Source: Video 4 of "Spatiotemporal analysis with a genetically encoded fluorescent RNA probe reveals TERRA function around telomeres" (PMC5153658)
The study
The authors built a fluorescent probe for TERRA, a non-coding RNA transcribed from telomeres. Two probe molecules binding next to each other on the RNA's UUAGGG repeats rebuild EGFP, which then fluoresces. They track single TERRA particles in living human osteosarcoma U2OS cells, together with telomeres labelled by stably expressed iRFP-TRF1.

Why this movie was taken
It is part of the analysis of TERRA motion. It is a reconstruction, not raw fluorescence: detected spots in a nucleus are redrawn as Gaussian spots on a black background (in the methods, 200 nm wide for TERRA and 500 nm for telomeres). Magenta marks telomeres. TERRA spots are coloured by the diffusion coefficient of their track: orange (stationary) if below a cut-off of 0.0553 µm²/s set from chemically fixed cells, cyan (mobile) otherwise. Only a thin layer, about ±200 nm around the focal plane, is detected. Single panel, 100 ms per frame, 77 frames; no clock is printed. Scale bar 4 µm. No treatment is stated.

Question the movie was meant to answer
How do individual TERRA spots move in the nucleus, and where are spots of each motion class found relative to telomeres?

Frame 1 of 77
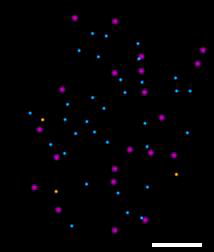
This is the nucleus of a living U2OS cell, where RNA polymerase II transcribes telomeres into TERRA, a non-coding RNA ending in UUAGGG repeats. In other work, TERRA binds telomeric proteins, including TRF1 and TRF2 (PMC9500956), and can pair with telomeric DNA as hybrids in ALT cells (PMC4218956). U2OS cells maintain telomeres by recombination (ALT) rather than telomerase, and such cells typically have abundant TERRA. A TERRA particle should therefore either diffuse through the nucleoplasm or be held by chromatin or another structure. The movie tests which it does, and whether held particles sit at telomeres.

In this thin optical slice, TERRA is spread through the nucleus, not confined to chromosome ends: about 35 particles lie among roughly 20 TRF1-marked telomeres. They are only about half of the spots detected in this nucleus, as the companion reconstruction shows; the rest were probably too brief to classify. About 32 belong to mobile tracks and only three to stationary ones, so most tracked TERRA is probably not firmly anchored. Mobile particles lie within about 0.3 to 0.4 µm of two telomeres, while the three stationary ones lie roughly 0.8 to 1.5 µm from the nearest visible telomere. They may be held elsewhere, or by telomeres outside the slice. One frame shows no motion; each class comes from the whole track, and proximity alone does not establish binding.

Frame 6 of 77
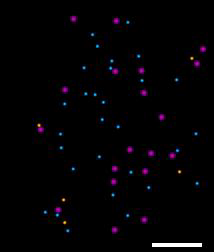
Over this half second TERRA shows two kinds of behaviour: much of the mobile population redistributes through the nucleoplasm between frames, as expected of diffusing RNA-protein particles, while a few particles stay in small territories. Telomeres only jitter, consistent with their tethering to chromatin.

One stationary-class particle closes from about 0.8 to 0.4 µm from its neighbouring telomere, and another stays about 0.5 to 0.8 µm from a second telomere until both disappear, perhaps by leaving the slice together. A third stationary particle remains about 1.4 µm from the nearest visible telomere, so low mobility does not require a telomere in view.

The mobile class is mixed, which tempers my earlier inference that most particles are not held. One such particle lingers within about 0.3 µm of a telomere for five frames, and another barely moves between two telomeres. These are probably transient binding or local confinement, with faster movement elsewhere in their tracks, but binding is not shown.

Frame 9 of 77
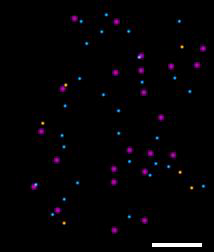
Over these 0.3 s TERRA samples telomeres transiently, while some particles stay held at or away from them. One apparent mobile track passes from one side of a telomere to the other, within about 0.4 to 0.6 µm for three frames, then is about 1 µm away, as expected of a diffusing RNA that meets a telomere without being captured firmly.

A newly detected stationary particle stays 0.4 to 0.5 µm from its telomere and shifts slightly the same way, suggesting a shared chromatin environment. Another holds about 0.4 µm from its telomere, then widens to 0.7 µm, so any tether is probably loose. Three more hardly move more than 1 µm from any visible telomere.

The mobile-class particle that has lingered beside an upper telomere since the start does not leave when that telomere's TRF1 spot drops out in frames 6 to 8. It stays within about 0.3 µm of the site, and TRF1 returns about 0.2 µm from it. The raw TRF1 recording still shows the telomere dimly there, so this is lost detection rather than a telomere arriving, and the particle has kept its place for about 0.8 s. Near the bottom left another telomere returns, about 0.2 to 0.3 µm from a mobile particle seen for two frames. TERRA that seems alone may therefore be beside an undetected telomere, though overlap still does not prove binding.

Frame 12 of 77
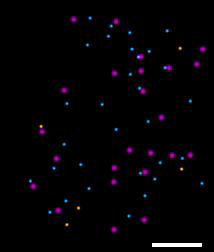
TERRA mostly visits telomeres without settling firmly, and most stationary TERRA is held elsewhere, but one mobile-class particle has kept its upper telomere since the start. The mobile particle lingering between two telomeres closes on one, from about 0.8 to 0.35 µm, mostly by its own small steps. Another drifts from about 0.4 to 0.85 µm from its telomere, toward a second telomere that has just come into view.

The two particles beside the telomeres that returned to view now differ. The long-resident one stays within 0.3 µm throughout, suggesting retention. The other wanders from about 0.2 to 0.8 µm, then back to 0.5 µm, so it may be loosely tethered or simply diffusing nearby. With this many particles, some close meetings are expected by chance.

A stationary particle about 0.35 µm from its telomere vanishes while TRF1 stays in view; release, leaving the slice, bleaching or a missed detection could explain this. Of five stationary particles now, four lie at least 1.3 µm from any visible telomere, probably held by other chromatin or by telomeres outside the slice.

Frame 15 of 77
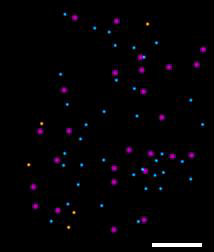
Retention at telomeres now separates from simple visiting. The particle I thought retained stays within 0.3 µm of its telomere for another 0.3 s while shifting to its opposite side, so any hold is probably flexible, perhaps through TRF proteins. The companion I called possibly tethered is no longer drawn after frame 12, although TRF1 remains; it may have diffused off or simply lost its track. Another mobile particle leaves, going from 0.35 to 0.8 µm before disappearing. The one nearing a second telomere comes within 0.4 µm, then retreats to 0.9 µm.

Stationary TERRA is not rigidly fixed: one particle closes from 0.4 to 0.1 µm from its telomere, then separates to 0.6 µm. Both shift, suggesting a loose link or independent motion within nearby chromatin.

Two newly detected stationary particles hold for three frames about 1.8 and 2.5 µm from any visible telomere. Low in the nucleus, three gather 1.2 to 1.6 µm from the nearest, until one vanishes. Non-telomeric chromatin or unseen telomeres could hold them.

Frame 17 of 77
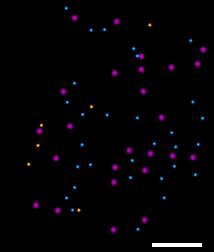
Two TERRA particles that began equally close to their telomeres now diverge. One, at the upper of two neighbouring telomeres in the upper nucleus, crosses from one side to the other, staying within about 0.3 µm while TRF1 barely shifts, as a flexible hold would allow. The other began about 0.26 µm from a telomere in the crowded lower nucleus; its most likely track leads to 0.9, then 1.25 µm, a visit or release, though close neighbours make linking uncertain. Near the bottom, another particle separates from about 0.45 to 0.9 µm.

The loosely held stationary particle returns from 0.6 to about 0.4 to 0.5 µm from its telomere, favouring confinement over escape. The other five stationary particles lie about 1.2 to 2.6 µm from any visible telomere, including a new one that holds for two frames. A stationary particle stays put when the nearest telomere, 1.8 µm away, disappears, so holding sites elsewhere remain likely. Another shifts about 0.4 µm, so its site must be loose or itself mobile.

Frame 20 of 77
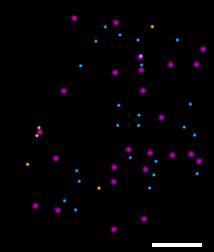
TERRA at two neighbouring telomeres in the upper nucleus strengthens the case for retention. At the upper one, the particle I called flexibly held moves from about 0.3 to within 0.1 to 0.15 µm for three frames, while another, newly detected, stays 0.3 to 0.4 µm from the lower one. By contrast, in the crowded lower nucleus a particle coincides with a telomere for a single frame, and its likely continuation is 0.8 µm away in the next, more like a chance visit.

The loosely held stationary particle on the left stays near 0.4 µm from its telomere. A second appears to jump about 0.8 µm to within 0.4 µm of that telomere. That is large for its class, so capture is possible, but loss of one particle and detection of another is as plausible.

The leftmost stationary particle vanishes for one frame and returns almost in place, so disappearance need not mean release. One mobile-class particle lingers about 1.8 µm from any visible telomere: slow motion also occurs elsewhere.

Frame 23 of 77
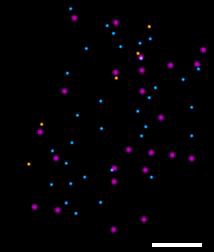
TERRA is now held beside telomeres more often than my note at frame 12 implied: three of the five stationary particles lie within about 0.4 to 0.6 µm of TRF1. One newly detected particle keeps about 0.4 µm from an upper telomere for three frames, suggesting tethering there or in adjoining chromatin. The two farther away, over 2 µm from any visible telomere, still argue for other holding sites.

At the flexibly held particle's telomere, that particle swings from side to side within about 0.2 µm, and a stationary one appears 0.4 µm away. One telomere might hold several TERRA molecules, but a single frame of the newcomer cannot show this. The particle at the neighbouring telomere is gone after one frame, weakening my case for its retention.

On the left, one of the paired stationary particles vanishes and the other moves out from about 0.3 to 0.6–0.7 µm, making capture less likely and the link loose.

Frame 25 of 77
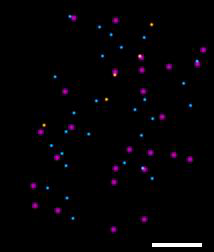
TERRA particles exchange rapidly around telomeres, while a smaller population stays held near TRF1. At the right-hand telomere, one mobile particle most likely moves from 0.4 to 1 µm away while another arrives, within about 0.3 µm. In the lower nucleus, a mobile particle appears to leave one telomere as another reaches its neighbour. This resembles repeated diffusive encounters, though linking crowded particles over such steps is uncertain.

At the flexibly held particle's telomere, only the stationary newcomer remains, now within about 0.15 µm. The long-resident mobile particle may have left or gone undetected, or the two tracks may have swapped identities, so two TERRA molecules sharing this telomere is not supported beyond one frame.

The nearby stationary particle tightens from about 0.5 to 0.25 µm from its telomere, and the left one keeps about 0.6 µm, consistent with flexible tethers. The far-left one vanishes, but a newly detected stationary particle holds over 2 µm from any visible telomere, so other sites still contribute.

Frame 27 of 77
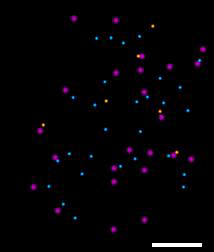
Stationary TERRA turns over at telomeres while the telomeres themselves barely move, so any hold there seems local and temporary. The particle I saw tightening on its upper telomere disappears though TRF1 remains; release, leaving the slice, bleaching or missed detection would all look alike. Two other stationary particles are newly detected, about 0.35 and 0.5 µm from telomeres already in view. Capture is possible, but one frame each cannot exclude entry from outside the slice. The stationary newcomer at the flexibly held particle's telomere stays within 0.3 µm, and the left one keeps 0.5 to 0.6 µm.

Mobile encounters end differently. In the lower nucleus, the recent arrival most likely departs in steps, from about 0.15 to 0.8 to 1.2 µm, as a diffusing visitor would. The one at the right-hand telomere instead swings across it within 0.35 µm for three frames, suggesting brief retention. Two stationary particles still hold over 2 µm from any visible telomere.

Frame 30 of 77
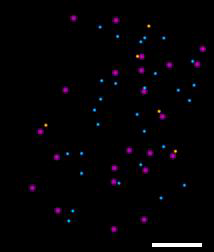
Stationary TERRA is now held mainly beside telomeres, and one shared site separates holding from visiting. At the lower-right telomere, the stationary particle keeps about 0.35 to 0.5 µm from TRF1 for four frames, while its mobile companion most likely moves from 0.4 to 0.8 to 1.3 µm away, nearer the neighbouring telomere. A local tether could hold one RNA while another diffuses past. The other stationary newcomer also persists, at about 0.5 to 0.65 µm. These two are therefore more than single-frame detections, though such gaps could mean attachment to adjacent chromatin rather than to TRF proteins.

Of five stationary particles, only one now lies over 2 µm from any visible telomere, because another vanished.

Mobile TERRA still lingers briefly: the right-hand particle loosens to about 0.45 µm, and one at the central telomere appears to cross to its far side, staying within 0.3 µm for two frames. A newly detected one drifts from 0.2 to 0.4 µm from a lower telomere.

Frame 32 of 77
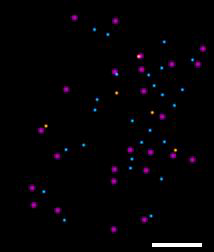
TERRA holding at telomeres is flexible and may break. The stationary particle at the flexibly held particle's telomere settles to about 0.2 µm, and those on the left and at the lower-right telomere keep roughly 0.5 µm. The one right of centre swings from about 0.5 to 0.3 µm, then to 0.9 µm while TRF1 barely moves. That last 0.65 µm step in 0.1 s is unusually large for its class, so release, a long tether or linking of two different particles are all possible.

Exchange continues among mobile TERRA. One most likely approaches an upper telomere, from about 0.9 to 0.4 to 0.25 µm, while the particle at the central telomere departs, from 0.3 to 0.5 to 0.9 µm, so its two close frames look like a visit rather than retention. The right-hand particle still lingers, at 0.45 to 0.7 µm.

A new stationary particle holds for two frames over 1.5 µm from any visible telomere, again favouring additional sites or telomeres outside the slice.

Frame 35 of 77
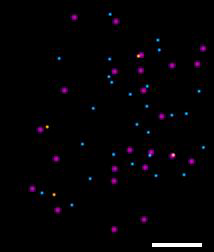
Stationary TERRA tightens on one telomere while holding elsewhere proves less firm. At the lower-right telomere, the stationary particle closes from about 0.5 to 0.25 to 0.1 µm while TRF1 barely moves, so a flexible tether probably lets it explore its site. The one at the flexibly held particle's telomere stays within 0.3 µm, and the left one keeps 0.5 to 0.6 µm. The particle that jumped from its telomere is undetected in the next frame, so release remains unproven.

The stationary particle I offered as evidence of another holding site steps about 0.7 µm and then vanishes, weakening that example. A new one appears 1.3 µm from any visible telomere, but only for one frame.

Mobile TERRA still visits. One particle stays within 0.3 µm of a lower telomere for three frames, suggesting brief retention. Two crowd the upper telomere I saw approached, within 0.45 µm; one remains at 0.35 µm in the next frame, and the nearest is 0.6 µm away a frame after that. The right-hand lingerer disappears though its TRF1 remains.

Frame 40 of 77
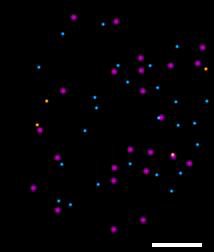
Two long-held TERRA particles now behave differently, and one shows how a broken track can mimic release. The stationary track at the flexibly held particle's telomere, there since about frame 23, goes from about 0.25 to 0.4 to 1.2 µm away by 3.6 s (frame 37), then ends while TRF1 stays put. However, the companion reconstruction, which draws every detected spot, shows a second particle about 0.4 µm from this telomere just before the jump and one within about 0.4 to 0.6 µm in each frame after it. A linking error, with TERRA still near the site, is therefore at least as likely as release. The left one instead crosses its telomere, from 0.6 to within 0.2 µm for three frames, then swings out to about 0.45 µm. The lower-right one stays within about 0.2 µm.

The stationary particle I discounted as a single detection held for three frames over 1.1 µm from any visible telomere, so brief holding elsewhere remains plausible. A new one persists 0.8 to 0.9 µm from a right-hand telomere.

One mobile particle probably arrives from about 1.1 µm away and stays within 0.3 µm of a telomere for three frames; two others drift away from theirs beyond 1 µm.

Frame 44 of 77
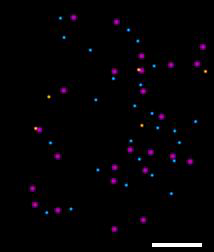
Stationary TERRA is lost from one telomere as another is detected holding at a different one, so occupancy keeps turning over while TRF1 barely moves. At the lower-right telomere, the particle swings from about 0.1 to 0.45 µm, then vanishes; release, bleaching or leaving the slice are all possible. A mobile particle then closes from 0.7 to 0.4 µm of the same telomere. In the upper nucleus, a newly detected stationary particle stays within about 0.25 µm of one telomere of a close pair for four frames, more than a brief crossing.

The clearest holding elsewhere is central: another new stationary particle barely moves for four frames, at least 1.5 µm from any visible telomere. Other chromatin or a nuclear body could hold it, as could an unseen telomere.

The mobile particle that had lingered 0.3 µm from a telomere most likely departs to about 1 µm. Another hovers at a central telomere, loosening from 0.3 to 0.55 µm, probably confined without firm capture.

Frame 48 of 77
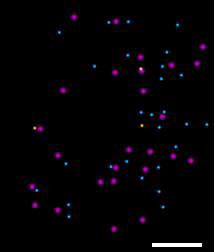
TERRA now shows durable holding and brief encounters side by side. In the upper nucleus, the stationary particle at one telomere of the close pair stays within about 0.3 µm of TRF1 for four more frames, extending its hold to about 0.8 s. The left one keeps about 0.45 to 0.55 µm. The central stationary particle, over 1.5 µm from any visible telomere, also persists, strengthening the case for a holding site that is either non-telomeric or at an unseen telomere. The right-hand one keeps 0.8 to 0.9 µm, then vanishes while TRF1 remains, so release is only one possibility.

At the topmost central telomere, a mobile particle most likely closes from about 1.2 to 0.7 to 0.3 to 0.1 µm, but the next frame shows only particles 0.6 and 1 µm away: even direct overlap need not mean capture. Elsewhere, one mobile particle arrives at a lower telomere, from 1.4 to about 0.4 µm, while the central hoverer drifts to 0.75 µm and disappears, favouring loose confinement over attachment.

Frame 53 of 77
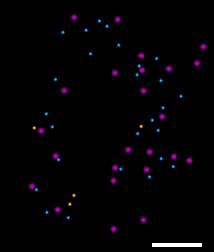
Stationary tracks move away from telomeres as one long hold ends, though TERRA itself may not have left. In the upper nucleus, the stationary particle at the close pair moves to overlap TRF1 directly at frame 50, then is undetected in the next frame, about 1 s after it first appeared. One frame later a mobile-class particle lies 0.3 µm from the same telomere, and by the end two are within about 0.4 to 0.5 µm. Fresh visitors could explain this, but a one-frame gap is just as well explained by the same RNA returning under a new track and class.

Of four stationary particles now, only the left one, at 0.45 to 0.7 µm, is near a visible telomere, so the mainly telomeric holding I noted at frame 30 was temporary. The central one persists over 1.7 µm away, and two appear in the lower left, about 1.1 and 1.7 µm away. Another holds for four frames about 0.9 µm off, then vanishes.

Mobile-class TERRA can also linger: at the lower-left telomere one swings within 0.5 µm for six frames, suggesting loose retention.

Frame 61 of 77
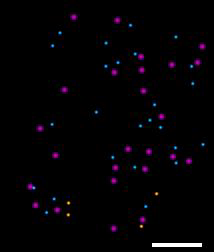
Two long-lived stationary tracks end, while holding continues in particles classed as mobile. The left one keeps 0.5 to 0.6 µm from its telomere until frame 56, then is undetected although TRF1 remains. The central stationary track ends after frame 53, but a mobile-class particle reoccupies nearly the same place within two frames and stays there to the end of the interval, still over 1.5 µm from any visible telomere. A broken track is more likely than release.

At the close pair in the upper nucleus, mobile-class TERRA stays within about 0.1 to 0.45 µm of TRF1 from frame 54 to 59, swinging around it and ending in direct overlap, before it is lost. With the earlier stationary track, that site was occupied almost without a break for about 1.8 s.

At the lower-left telomere, the mobile-class lingerer stays within about 0.3 µm of TRF1 throughout, even overlapping it, extending its stay to about 1.5 s and strengthening the case for flexible retention.

Two stationary particles in the lower left hold about 1 µm from the same telomere, too far to suggest direct binding; shared chromatin might confine them. Two more, one about 0.5 µm from the bottom-right telomere, appear only in the last frame.

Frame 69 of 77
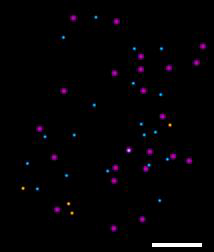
Loss of a telomere from view now shows how a held TERRA can look telomere-free. At the lower-left telomere, TRF1 is no longer detected after frame 61, while its mobile-class lingerer stays in place two frames longer, about 1.7 s in all. A stationary particle is then detected within about 0.4 to 0.7 µm of that telomere's last position until the end of the interval. The raw TRF1 recording still shows a faint telomere there as detection stops, so a dim telomere or its neighbouring chromatin could hold it, though whether it is the same RNA is unclear.

The central site, over 1.5 µm from any visible telomere, stays occupied by a mobile-class particle that barely moves. The two stationary particles near the lower-left nucleus's next telomere persist about 0.8 to 1.4 µm from it, despite one disappearing briefly, supporting stable confinement. Another stays about 0.9 to 1.1 µm from a right-hand telomere for four frames. The one at the bottom-right telomere loosens from 0.5 to 0.75 µm, then vanishes.

Mobile TERRA keeps visiting: one lingers about 0.4 to 0.5 µm from an upper telomere before drifting to 0.8 µm; another probably closes from 1.1 to 0.55 µm, then overlaps a central telomere. Overlap at an upper-right telomere lasted one frame, so contact need not mean capture.

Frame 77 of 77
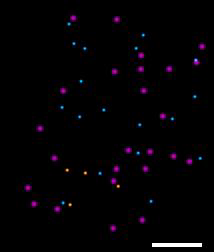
TERRA ends the movie as it began, mostly mobile, with holding both beside telomeres and away from them. A lower-right telomere shows an apparent complete visit: a mobile particle moves from about 0.5 µm to within about 0.2 µm for three observed frames, then most likely leaves, to 0.7 and perhaps 1.4 µm. Another hovers 0.5 to 0.8 µm from an upper-right telomere before overlapping it. The central overlap I noted last lasts no further.

The clearest hold away from telomeres is central: a mobile-class particle keeps within about 0.2 µm of the same place in every frame to the end, where a stationary one sat from 4.0 s, so this site has been occupied almost without a break for about 3.6 s. Another chromatin site, a nuclear body or an unseen telomere could hold it.

At the lower left, TRF1 reappears about 0.4 µm from where the stationary particle was last seen, supporting an unseen telomere there. Yet another stationary particle holds at least four frames over 2 µm from any visible telomere. Of the lower-left pair, one keeps 0.8 to 1.1 µm; the other steps out to 2 µm and vanishes, weakening my "stable confinement".

A mobile-class particle replaces the right-hand stationary one at similar distance, so class changes may reflect broken tracks rather than altered binding.

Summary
TERRA in this U2OS nucleus behaves as a mainly diffusing RNA with a small, changing held population, while TRF1-marked telomeres only jitter (about 0.07 µm per frame), as chromatin-tethered structures should. At 0 s, about 32 of 35 drawn particles belong to mobile tracks. Only about half of all detected spots are drawn, so a particle that vanishes has not necessarily gone. Many redistribute between 0.1 s frames, passing telomeres or briefly overlapping them. Others linger: at one upper telomere a mobile-class particle stays mostly within 0.3 µm for 0–2.2 s, then a stationary one occupies that site until about 3.5 s. Its apparent release is doubtful, because undrawn detections continue beside the telomere. Stationary particles are mainly telomeric around 2.9 s, but this balance is temporary. One stays near the left telomere, with swings, until 5.5 s. A neighbouring upper telomere is occupied from 4.0 to 5.8 s, first by stationary, then by mobile-class TERRA. A central site over 1.5 µm from visible telomeres is occupied almost continuously from 4.0 s to the end, again across both classes. A mobile-class particle lingers at a lower-left telomere for about 1.7 s, to 6.2 s. Telomeric proteins, R-loops or nearby chromatin probably hold TERRA, but the movie identifies none of them.

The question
The movie answers partly. TERRA shows free-looking movement, brief visits and flexible confinement. Mobile spots occur throughout the nucleus; stationary spots occur beside telomeres (frames 30, 44) and far from them (frames 17, 44, 77). Over the whole movie about 24% of stationary detections lie within 0.5 µm of TRF1, against 9% of mobile ones; shifting the telomere pattern at random gives about 6–8%. So mobile closeness is near chance, while stationary TERRA is enriched. That enrichment comes from about nine of 41 stationary tracks in one nucleus, and most stationary tracks lie beyond 1 µm. This agrees with other U2OS work, where telomeric TERRA foci moved more slowly than others over 0–1 s (PMC8841788), and with transient telomere contacts in another cancer line (PMC6152429). Class is a whole-track label: the fixed-cell cut-off corresponds to steps of about 0.15 µm per frame, and mobile-class particles can stay in one place for over a second. Thin-slice detection and uncertain linking prevent firm conclusions about binding, release or TERRA truly away from telomeres.

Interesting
1. Stationary TERRA often sits 0.3–0.6 µm from TRF1, not on it (frames 17, 30). It may be held by subtelomeric chromatin or a long RNA tether. Fairly sure of the gap. A channel shift is unlikely to explain all of it, since close mobile pairs show no mean offset and some stationary particles reach 0.1 µm. Test with subtelomere labelling and RNase H1, which removes R-loops.

2. Some TERRA holds one place far from visible telomeres: a stationary particle in the upper nucleus about 2.5 µm away for 1.8 s (frames 13–31), and the central site for about 3.6 s (frames 41–77). These could be non-telomeric holding sites. Sure of the persistence, less of the identity: dim telomeres drop below detection while still faintly present in the raw TRF1 recording. Test with fast volumetric imaging and markers for PML bodies or candidate loci.

3. Drawn TERRA falls from about 35 per frame in the first 2 s to about 26 in the last 2 s, while visible telomeres do not decline. In the companion raw recordings, probe fluorescence falls by almost half over 7 s while TRF1 brightness holds, so reporter bleaching is the likeliest cause, and it would shorten apparent holding. Test by varying illumination and frame interval.

